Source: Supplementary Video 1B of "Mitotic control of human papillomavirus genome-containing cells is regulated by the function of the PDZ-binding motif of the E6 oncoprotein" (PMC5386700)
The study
The authors put complete HPV18 genomes, wild type or mutant, into primary human foreskin keratinocytes from three donors and compare how the cells divide. The mutant, E6ΔPDZ, makes an E6 protein without its last four amino acids, the motif that binds PDZ-domain proteins.

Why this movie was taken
It is one of four example films (two genomes, two examples each) from live imaging of unsynchronised colonies. It shows E6ΔPDZ cells; the donor is not stated. Single panel, grey phase contrast, no fluorescent marker. Cells grow in a monolayer on irradiated J2-3T3 mouse fibroblast feeder cells, so both cell types may be in view. The legend says a red circle marks the cell to follow. Imaging was at 10x, every 7 min for up to 16 h; the time span of this clip is not stated, and no clock or scale bar is visible in the frames seen.

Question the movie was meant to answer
How does the marked E6ΔPDZ cell go through mitosis, and how long does it take?

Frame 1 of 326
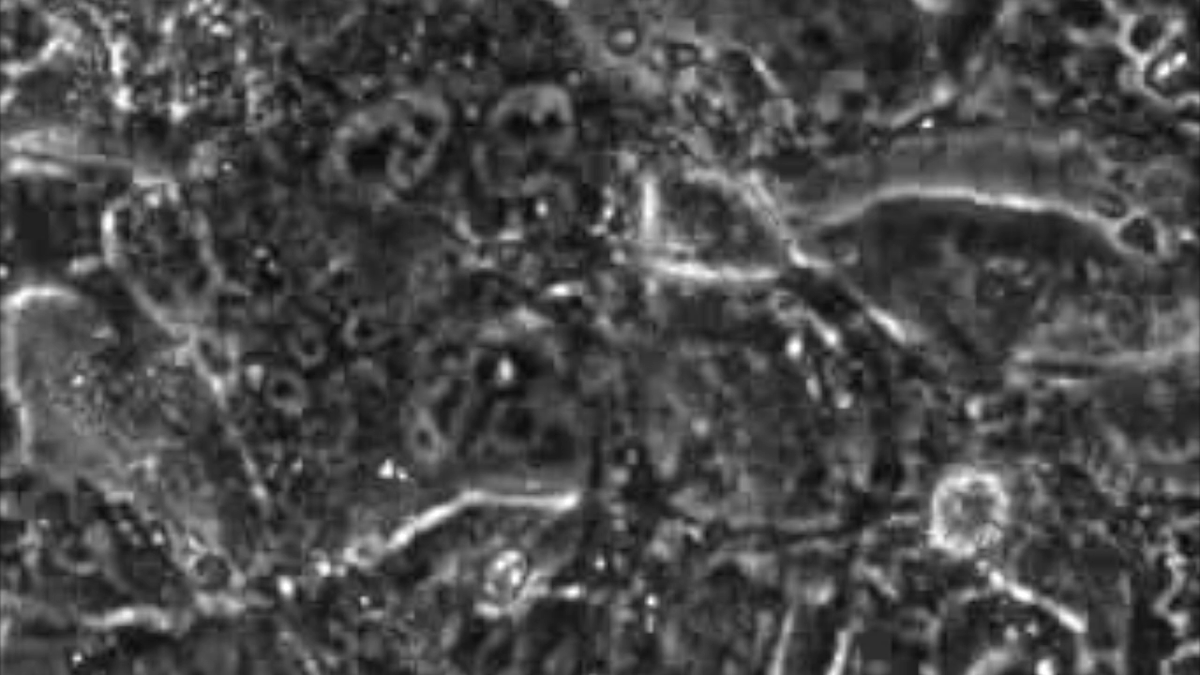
These human keratinocytes carry complete HPV18 genomes and grow as a flat sheet among irradiated mouse fibroblasts, which support them but cannot keep dividing. In other work, viral E7 disables Rb family proteins and pushes cells into the cycle, while E6, with the host ligase E6AP, destroys p53 and weakens the checkpoints that would answer this. E6's C-terminal motif also binds PDZ proteins such as Dlg and Scribble, which organise polarity and junctions and, in some cells, help position the spindle. The mutant lacks that motif, so the film asks how a cell completes mitosis when E6 should no longer engage those partners. Normally the cell loosens its adhesions, stiffens its cortex and rounds up, aligns and separates its chromosomes, then cleaves and respreads.

At this moment most cells are spread and apparently in interphase. A small angular cell near the centre, edged by bright phase borders, is still anchored between its neighbours and shows no rounding or furrow. Paired outlines with dark interior bodies to its upper left are probably nuclei with nucleoli. One compact, bright-rimmed cell at lower right has rounded up, either for mitosis or because it is dying or detaching; one frame cannot decide. No circle yet identifies the followed cell.

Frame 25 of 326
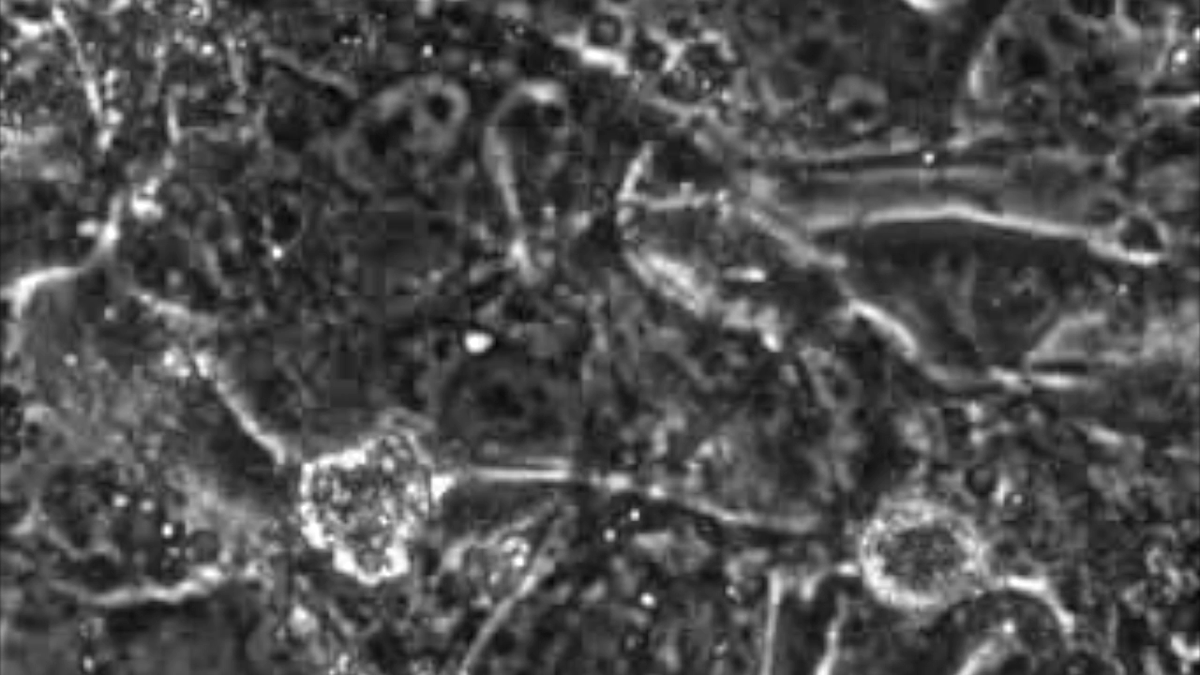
A keratinocyte or feeder cell has abruptly gathered into a large, granular, bright-edged body where two cell borders meet, at the lower margin of the central sheet. That margin first grew thick and ruffled while the adjoining border sharpened into a straight ridge, which suggests edges lifting or contracting before the sudden change. Mitotic rounding, driven by weaker adhesion, actomyosin tension and osmotic pressure, could produce this, but the lumpy, lobed outline fits cortical blebbing equally well, so a dying cell, or one that has drifted in from above, remains possible. No metaphase plate or furrow is visible.

The earlier rounded cell stayed compact for most of the interval and is now broader with a darker centre. It may be swelling or flattening, but it shows no cleavage. The small angular cell has only reshaped its edges. No circle marks the followed cell yet. Each image is held for five frames, so any mitosis has to be timed by image changes rather than frames, at about 7 minutes per change if none were skipped.

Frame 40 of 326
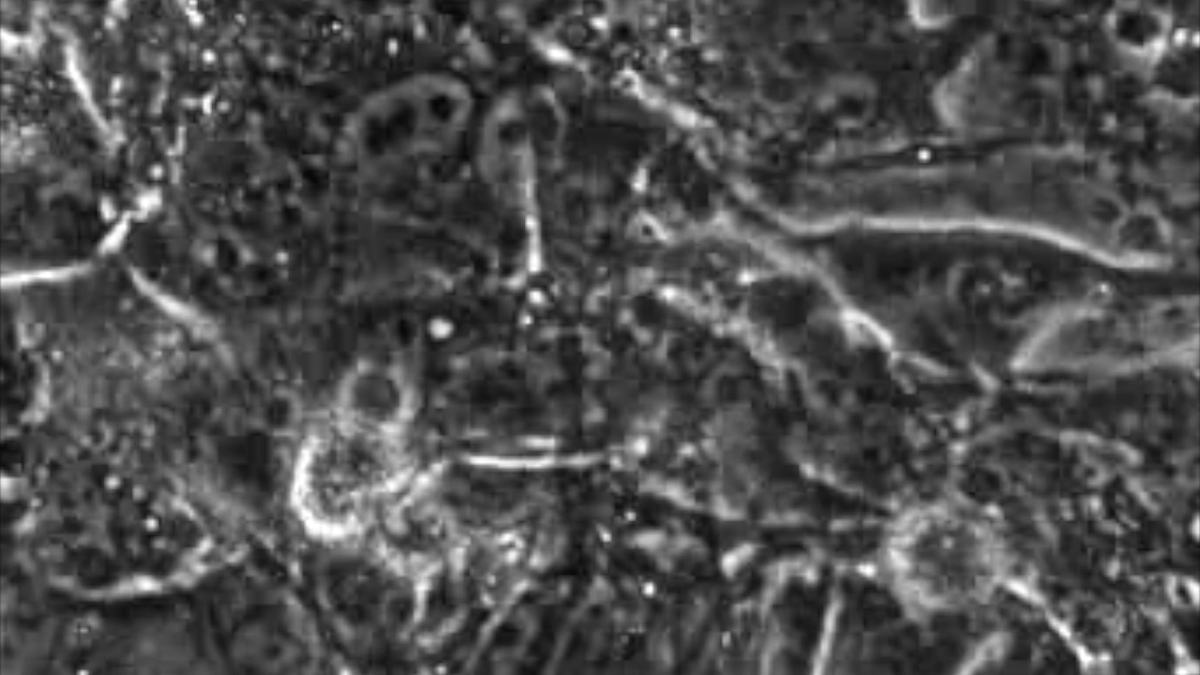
The compact cell is churning at its surface rather than holding the smooth sphere expected of a metaphase cell. It first breaks into a cluster of bright blebs around a dense lower body, then briefly forms two unequal rounded lobes, and now appears as one crescent-edged mass with a ring-like bleb above and ragged membrane below. Such blebs form when cortical contraction drives cytoplasm through weak points in the membrane–cortex attachment. This weakens the case for ordinary mitotic rounding and favours death. A disordered or failed cytokinesis could also give transient lobes, but no clear furrow or paired daughters is visible.

The neighbouring border leading up from this cell has faded, perhaps as tension or contact there was lost. The other rounded cell has a dimmer, rougher rim, so it may be flattening; it has not cleaved.

The picture changes about every five frames, so with no acquisitions skipped this spans roughly 21 minutes. Still no circle appears.

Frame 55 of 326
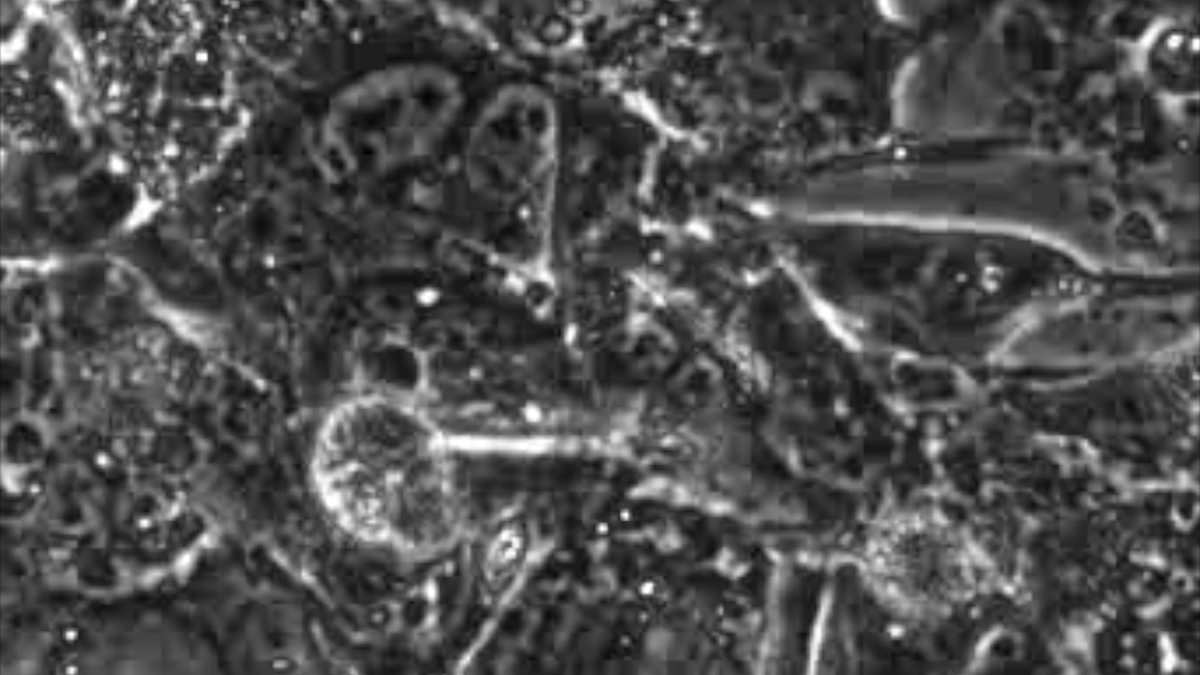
The blebbing cell regains a nearly spherical outline, then loosens again. Its crescent gathers into a smooth, continuous rim while a small lobe beside it disappears, so the cortex has probably evened out its tension and taken up or covered the protrusions. That keeps mitotic rounding possible, and my earlier lean toward death was too firm, since dividing cells can also bleb. But the granular interior shows no chromosome plate. The cell then broadens on the side away from its persistent upper bleb, and its rim thins, which could mean early respreading or osmotic swelling as the membrane fails; a small focus shift may exaggerate the thinning. No furrow appears.

The straight border meeting this cell brightens and thickens, probably as a taut or lifted neighbouring edge. The other rounded cell loses its crisp rim and grows ragged, without cleaving; it could be flattening or breaking down.

Still no circle identifies the followed cell.

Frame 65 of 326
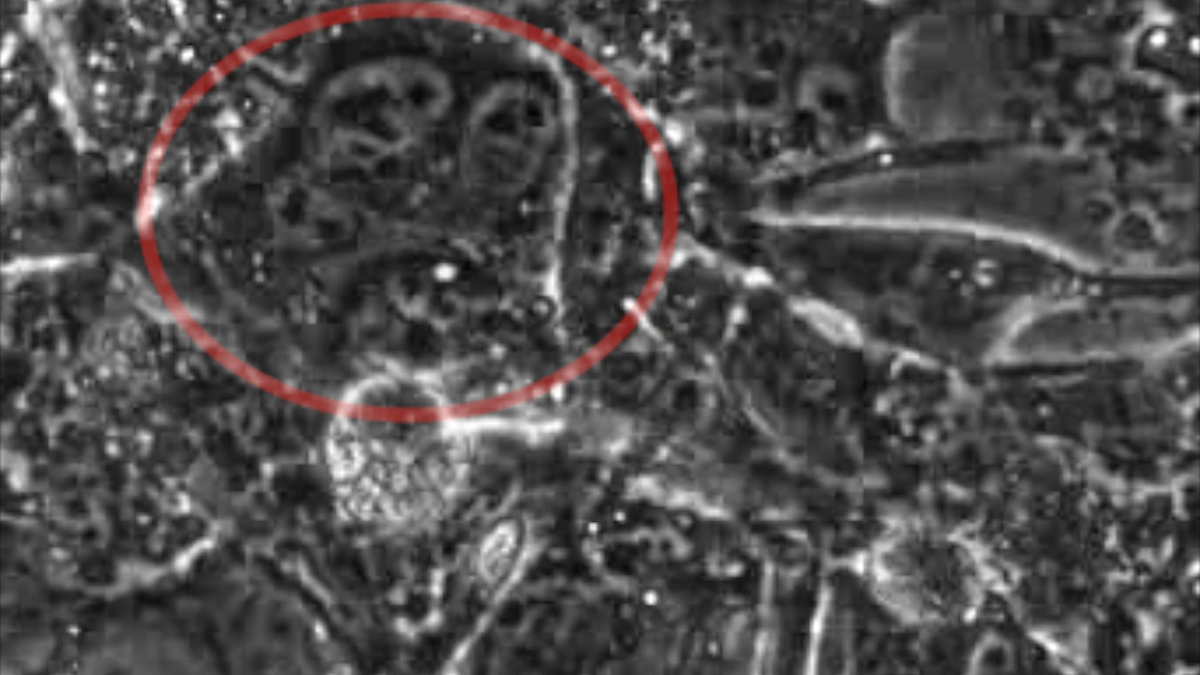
The followed cell lies within the circle that now appears, so my attention to the blebbing body was probably misplaced, but the circle encloses more than one candidate. Its upper half holds the large nuclei noted from the start, which keep clear outlines and dark bodies that are probably nucleoli, structures that normally disappear as chromosomes condense and the envelope breaks down. Below them, beneath a faint arc and beside a bright granule, the cytoplasm of another cell, or of the same one, holds fainter dark bodies that may also belong to nuclei. Everything inside is still in interphase. No border is visible between the upper nuclei, so they may share one cytoplasm, perhaps after an earlier failed cytokinesis or a fusion, but a thin, overlapping boundary could be hidden in phase contrast. The border beside the right-hand nucleus lengthens into a smoother line, suggesting its edge or contact is remodelling; there is no rounding yet.

The body at the circle's lower edge loses its smooth rim and its interior becomes coarsely granular, without a furrow. That again fits degeneration better than mitosis, though it is not decisive.

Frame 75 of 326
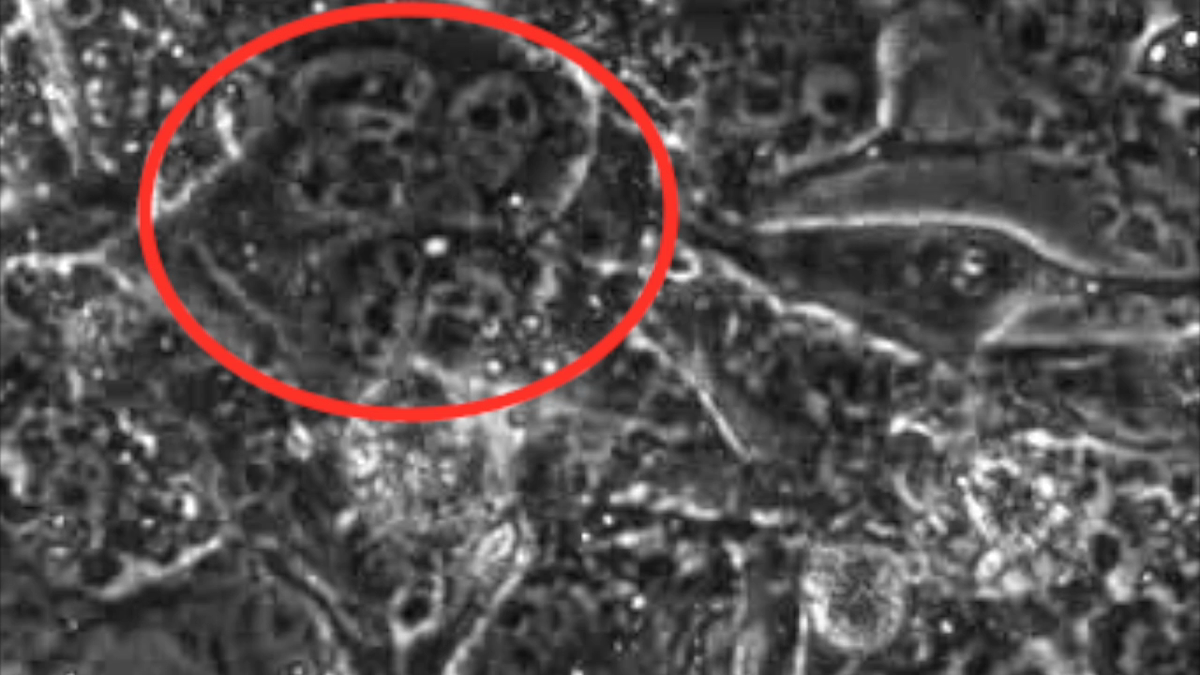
The marked cell or cells are still in interphase: the two upper nuclei keep their outlines, and the right one now shows two distinct dark bodies, probably nucleoli, so there is no sign of envelope breakdown. Two further nucleus-like outlines become clearer in the lower half of the circle. They could belong to a neighbour, or to the same cell if it has several nuclei, as failed cytokinesis or fusion can produce; a faint arc between the upper and lower pairs might be a border. My reading of one binucleate cell is therefore less secure. The edge beside the right-hand nucleus bows outward and its lower part fades, suggesting contacts there are being remodelled, without retraction or rounding.

The blebbing body below loses its remaining rim and becomes a diffuse granular patch, which fits breakdown or flattening, with no furrow. At lower right, the ragged cell has become compact again, and a coarse, bright granular mass abruptly appears beside it, perhaps a blebbing cell or drifting remnant.

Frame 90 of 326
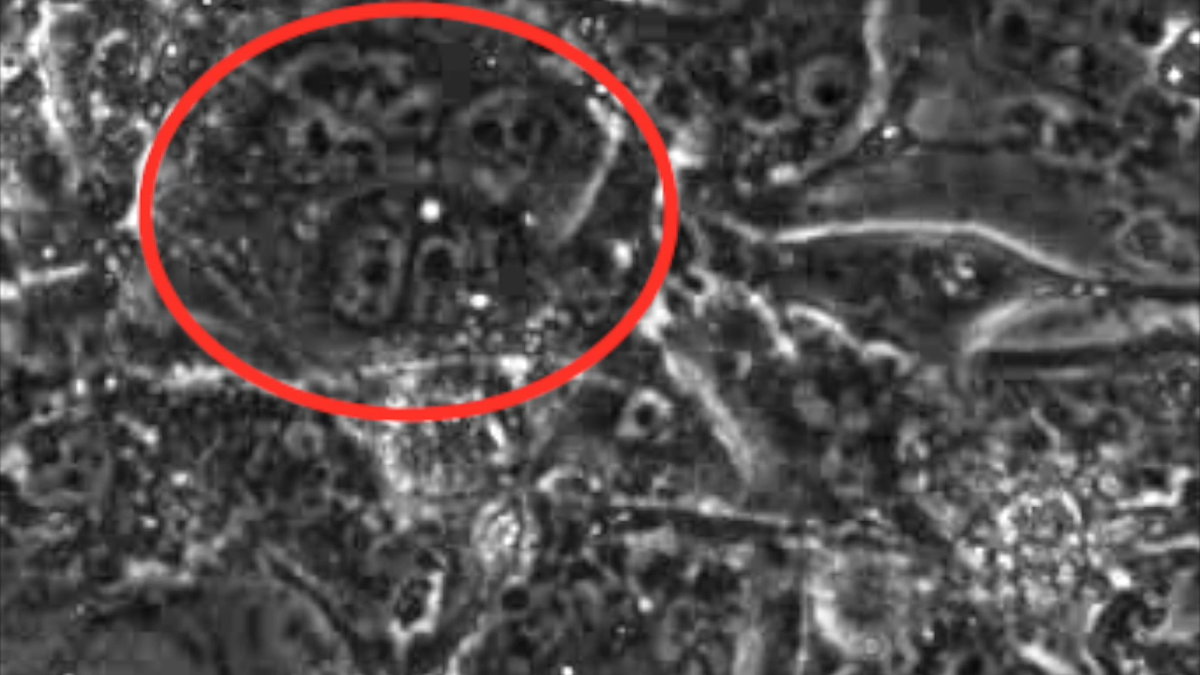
The marked region remains in interphase, and its lower two nuclei are now plain: they lie side by side, almost mirror images, with sharp envelopes and dark bodies that are probably nucleoli. A thin dark line separates them. It may be a membrane between two daughter cells or only the narrow gap between two nuclei sharing one cytoplasm, as failed cytokinesis or fusion would leave. Their clearer outlines could come from cytoplasm thinning as the cell flattens, though a focus change could also contribute. Above them, at least three nuclei rather than the two I counted also keep their outlines: a long one at the upper left, a second just beneath it and one to the right. No envelope breakdown or rounding has begun in either group.

The lower margin of the marked region is remodelling: a curved edge gives way to a straighter, bright one across the top of the granular patch, which shrinks and dims. The marked cell may be spreading over this probable remnant. At lower right, the compact cell loses its sharp rim while the granular mass persists, with no furrow in either.

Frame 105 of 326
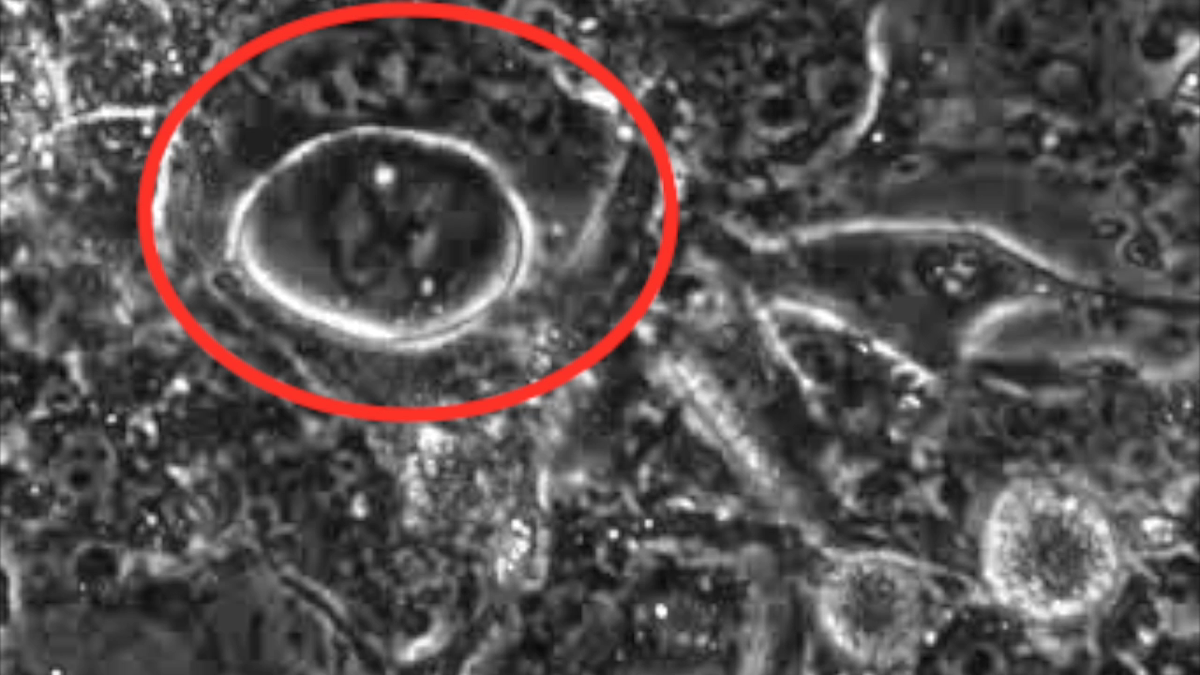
The marked cell is entering mitosis: it gathers into one smooth oval enclosing both lower nuclei. A single continuous rim with no internal border supports a binucleate cell, so the dark line was probably only the gap between its nuclei. The upper nuclei stay outside, in neighbouring cytoplasm, so one cell does not hold them all.

The lower edge tightens first, then the upper border lifts and the cell draws in to a lens before rounding, as expected when adhesions weaken and the actomyosin cortex contracts. Meanwhile both nuclei lose their crisp outlines and dark bodies together, leaving irregular central patches. This suggests condensation and envelope breakdown, probably synchronised by CDK1–cyclin B in shared cytoplasm. No metaphase plate is resolved; two nuclei could bring extra centrosomes and a multipolar spindle.

Rounding spans three image changes, roughly 21 minutes if none were skipped. At lower right, the granular mass becomes a rough-rimmed sphere, its fate unclear.

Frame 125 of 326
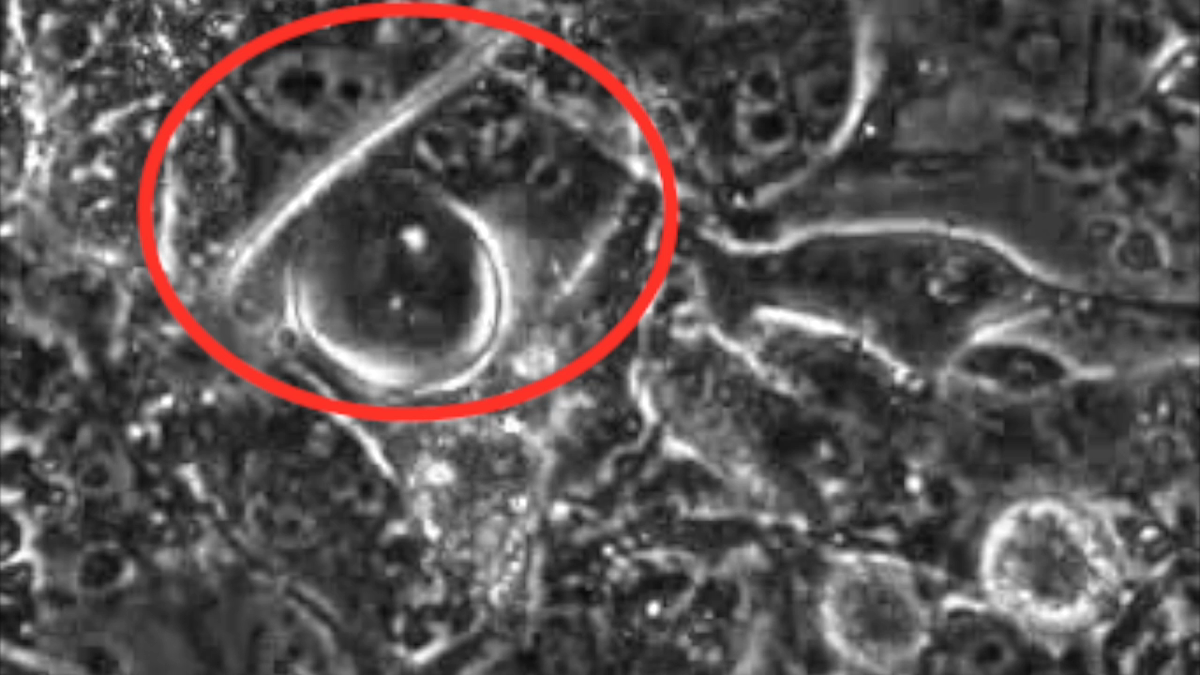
The marked cell is still rounded in mitosis, with no furrow and no anaphase separation, but its interior hints at three spindle poles. A dark band with three arms separates three pale zones, one on the left, one at upper right and one at lower right; it is clearest in the first half of the interval and then fades. A bipolar metaphase seen edge-on gives one bar between two clear zones, so the chromosomes have probably gathered into a branched plate, with each pale zone being cytoplasm cleared by part of the spindle. Phase contrast cannot identify chromosomes, and the bright granules, probably vesicles or lipid droplets, break up the pattern, so this remains probable rather than shown.

Over four image changes, about 28 minutes if none were skipped, the cell's long axis shortens by about a quarter until the outline is nearly circular, as expected when cortical tension and internal pressure raise a flat cell into a sphere.

Meanwhile a neighbour's edge sweeps in from the upper left as a taut, straight ridge, and the rounded cell shifts away from it. The ridge separates a crisp interphase nucleus from a cluster of nuclei lying against the rounded cell, so the upper nuclei belong to at least two cells. The upper rim then fades, probably through overlap or tilt rather than cleavage. The lower-right spheres stay rounded and undivided.

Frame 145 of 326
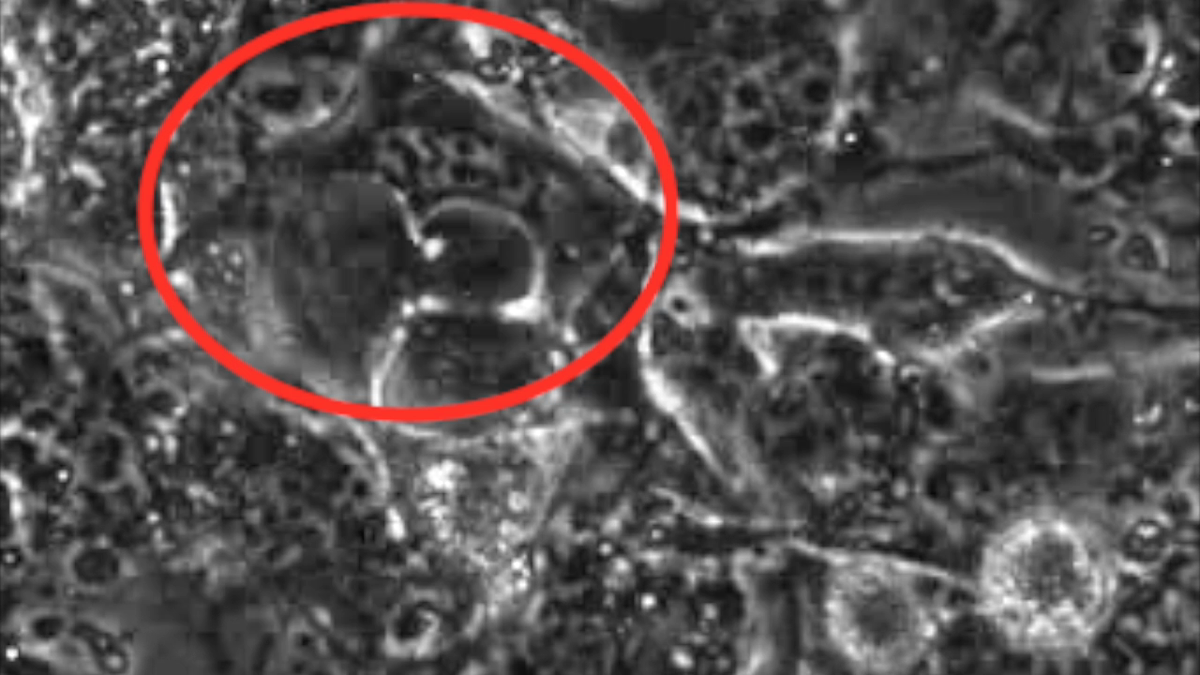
The marked cell is in cytokinesis and is cleaving into three lobes rather than two. It first broadens for two image changes, with faint dark patches scattered inside that may be separating chromosome masses. Within one further change a furrow pinches off a lower lobe, and in the next a notch from the upper edge, beside the bright granule, begins to divide the remainder into unequal left and right parts. The left and right lobes still lack a complete border, so three separate daughters are not yet certain.

Furrows form where spindle microtubules activate RhoA and an actomyosin ring, so three converging furrows probably reflect a tripolar spindle. The left, right and lower lobes match the three pale zones of the earlier branched band, which strengthens that reading. The binucleate state could explain it by bringing extra centrosomes: binucleate human bronchial cells have been filmed dividing into three (PMC5355243). HPV16 E7 also multiplies centrioles in other work (PMC3120798), and one cell cannot implicate the E6 mutation.

Full rounding to first furrow took seven image changes, about 49 minutes if none were skipped. The neighbouring ridge bends outward and then fades as the cell widens.

